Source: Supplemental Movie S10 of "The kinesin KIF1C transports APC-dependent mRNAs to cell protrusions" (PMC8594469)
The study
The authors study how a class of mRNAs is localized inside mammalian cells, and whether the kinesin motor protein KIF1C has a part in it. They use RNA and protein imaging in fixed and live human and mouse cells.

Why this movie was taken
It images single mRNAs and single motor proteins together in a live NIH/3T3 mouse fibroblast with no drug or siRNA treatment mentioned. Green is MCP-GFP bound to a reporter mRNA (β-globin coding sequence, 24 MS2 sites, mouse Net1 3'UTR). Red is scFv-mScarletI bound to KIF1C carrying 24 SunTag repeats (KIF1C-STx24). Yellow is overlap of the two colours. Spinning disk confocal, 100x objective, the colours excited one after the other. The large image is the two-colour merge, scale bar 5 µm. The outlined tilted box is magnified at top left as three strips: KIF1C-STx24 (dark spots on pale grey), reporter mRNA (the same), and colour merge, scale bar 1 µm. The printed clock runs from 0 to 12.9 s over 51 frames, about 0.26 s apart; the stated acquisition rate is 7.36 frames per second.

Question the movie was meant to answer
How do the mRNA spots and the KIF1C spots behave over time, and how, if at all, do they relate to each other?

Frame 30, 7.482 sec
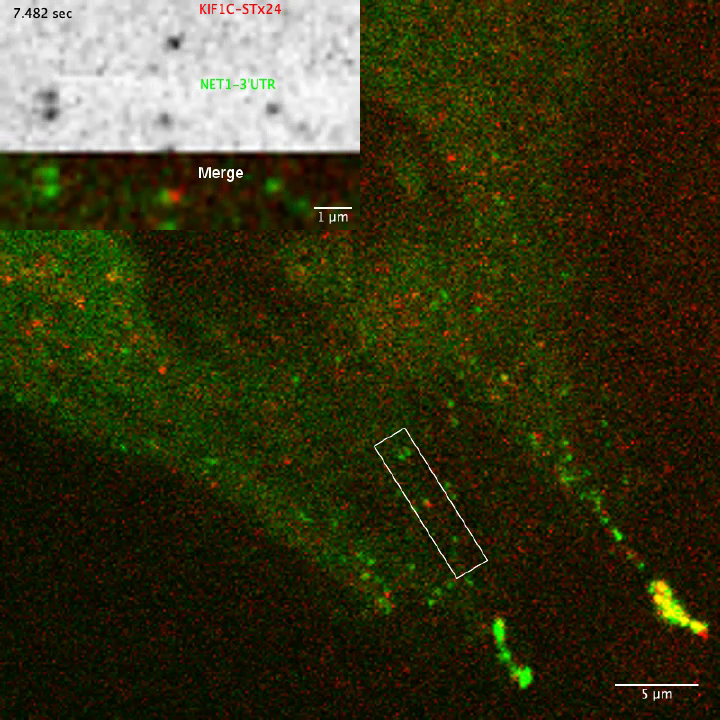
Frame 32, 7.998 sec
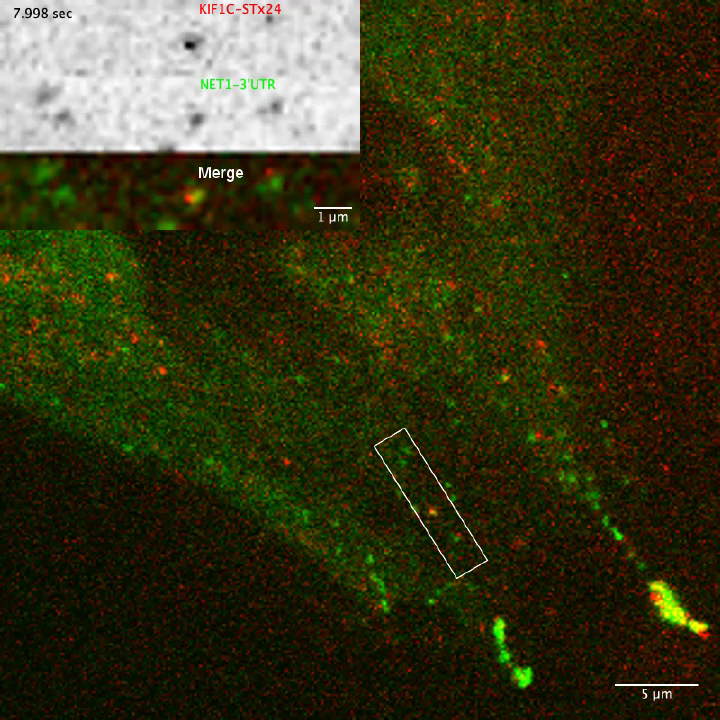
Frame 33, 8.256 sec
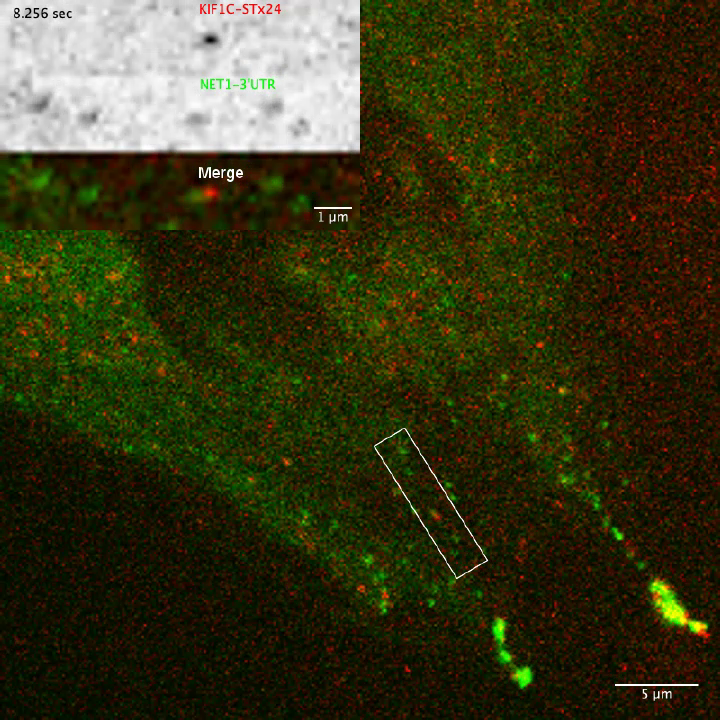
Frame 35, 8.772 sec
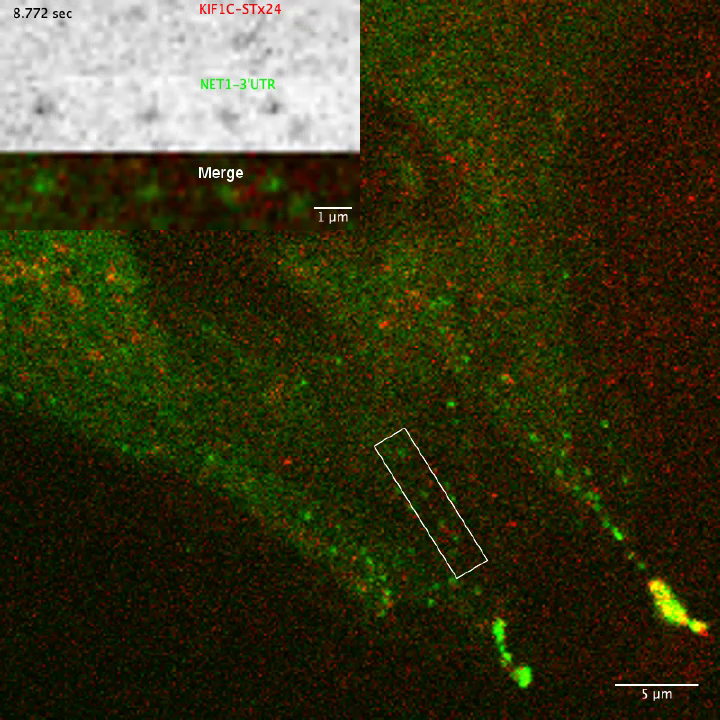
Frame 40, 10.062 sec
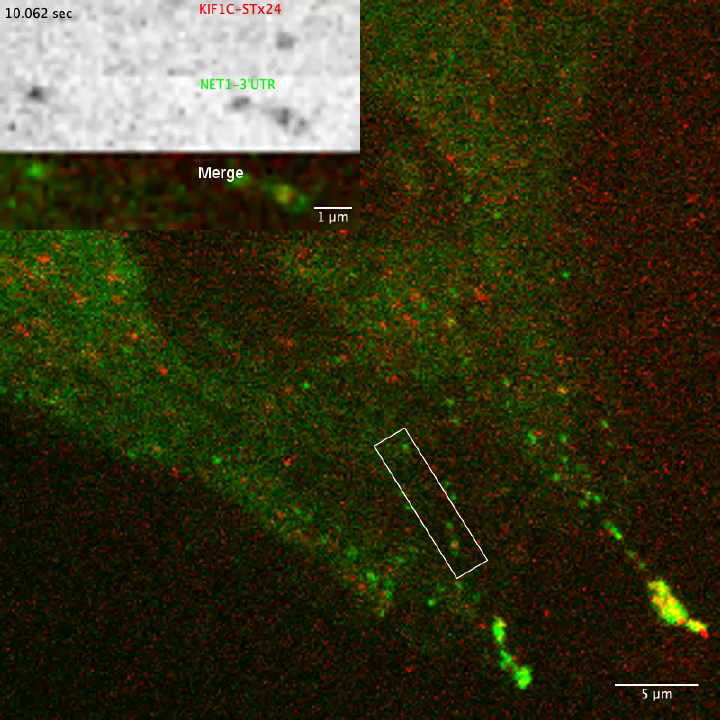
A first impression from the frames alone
A second mRNA makes a long outward run with no detectable tagged KIF1C. Seen: from about 8 s this mRNA takes a series of outward steps over several micrometres, at roughly 2 µm/s, with no KIF1C spot evident on it, while the other moving mRNA in the same box carries an obvious one. Inference: untagged endogenous KIF1C, a motor with too few labelled SunTags, or a different kinesin could move it. If another motor is responsible, Net1-type mRNAs have more than one route outward. Each frame alone could miss a dim motor, but the lack of signal persists through the run.

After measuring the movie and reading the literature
One mRNA runs outward with no visible KIF1C
In one movie of one cell, chosen to show a motor protein carrying a messenger RNA to the cell edge, another messenger RNA makes a faster, shorter outward run with no detectable labelled motor, most likely because it is pulled by ordinary copies of the motor that carry no label, though this was not tested.

What could not be tested comes first. No supplied movie can say which motor moved this mRNA: S9 is too crowded to track and S5 and S6 have no motor channel. The claim kept is therefore about one run in one cell.

The movie was chosen to show one Net1-reporter mRNA carried toward a protrusion by tagged KIF1C. The first reader noticed another mRNA in the box running outward without red signal. That is correct. The spot is found in 9 of 9 frames (32-40), covering 4.8 µm at a mean 2.3 µm/s. Averaged along the run, KIF1C signal is 2.2 grey levels, within the null of 0.9±1.8; the same measure on the tagged mRNA gives 84. The large image agrees.

Some results lean the other way. A window search gives slightly more red than the null (15.0 against 12.1±2.1). A wide lag scan peaks at 8.2, just over the null maximum of 7.0, 0.7 µm ahead of the mRNA; one frame near the tagged motor supplies about half. The tagged motor is also unusually bright, so a much dimmer one could be missed in single frames. None shows a motor on the mRNA.

Of three long directed chains in the field, two lack red; shuffled data gave up to one. The earlier one, frames 16-24, reaches the pause site just before the described run begins. The two may be one mRNA that ran, paused and ran again, so 'left behind' is unproven and two of three is no rate.

What pulls it is inference. Tagged KIF1C was added to cells whose own Kif1c is not reported removed, and depleting KIF1C, but not KIF5B or KIF3A, reduces directed runs. Unlabelled KIF1C is the ordinary answer. Speed helps little: 2.3 µm/s fits the paper's co-transport range, but the tagged mRNA here runs at 1.1 µm/s, and directed tracks span about 0.2-2.8 µm/s. Another kinesin remains possible, as some directed runs persist after siRNA, but incomplete knockdown explains that equally.

The paper half-contains the finding: its kymograph of this movie (Fig S6E) shows the second line, green only and unmarked. The passages read never mention such runs, and only co-transported tracks are plotted. No later count was found in the papers and searches listed.

In sum, a solid single event with a dull likely cause: absence of tagged KIF1C here does not mean absence of KIF1C.

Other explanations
1. Tagged KIF1C with almost no scFv-mScarletI, bleached or immature: about 15%. For: low scFv expression and lowest workable light; the comparison motor is unusually bright. Against: aligned signal no more than about 6% of that motor.
2. A different kinesin: about 10%. For: directed tracks fall only to about 1.5% from about 3.6% after KIF1C siRNA (read from Fig 4C); the authors accept that other kinesins may contribute to localization. Against: incomplete knockdown would give the same; KIF5B and KIF3A siRNA did not reduce directed tracks.
3. Spots joined by chance, focus or colour offset: about 2%. For: shuffled data can give one chain. Against: 9 of 9 frames, two trackings, the authors' own kymograph, green in focus, lag scan.
4. Hitch-hiking on an unlabelled organelle: about 3%; not tested.

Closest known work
Nearest: PMC8594469 (source, opened). Same movie and run, plotted in Fig S6E but not discussed; KIF1C-bearing runs and residual runs after siRNA are reported. Left as new: only the measurement that this run lacks tagged KIF1C, and the earlier red-free run outside the box.
PMC12002053 (passages opened): about 5% of NET1-reporter tracks are directed, significantly fewer after KIF1C or CNBP siRNA; no scoring of runs without motor in the passages read. PMC10111864 (passages opened): KIF1C tagged at its own locus; no paired mRNA-motor run analysis in the passages read. PMC11294625 (passages opened): KIF1C knockout mislocalizes RAB13 mRNA; no scoring of runs without motor in the passages read. PMC5638855 (searched for kinesin-1): only cites Yasuda 2017, not opened. Searches in checks showed no count of Net1-type mRNA runs lacking labelled KIF1C.

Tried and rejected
Lag scan: nothing from -12 to +12 px; the weak +27 px rise is driven largely by one frame near the tagged motor, and is reported as a measurement against. Bleed-through from green: none consistent. First automatic tracking was spoiled by the box outline, a masking error emptied the next, and one run returned nothing; a check is the corrected version. S9 tracking did not beat shuffled data and is not used. Clock: red leads green on the tagged mRNA by about 5-6 px (0.15 µm) at 1.1 µm/s, about 0.13 s, consistent with a 0.258 s pair of exposures, though a colour offset is not excluded.

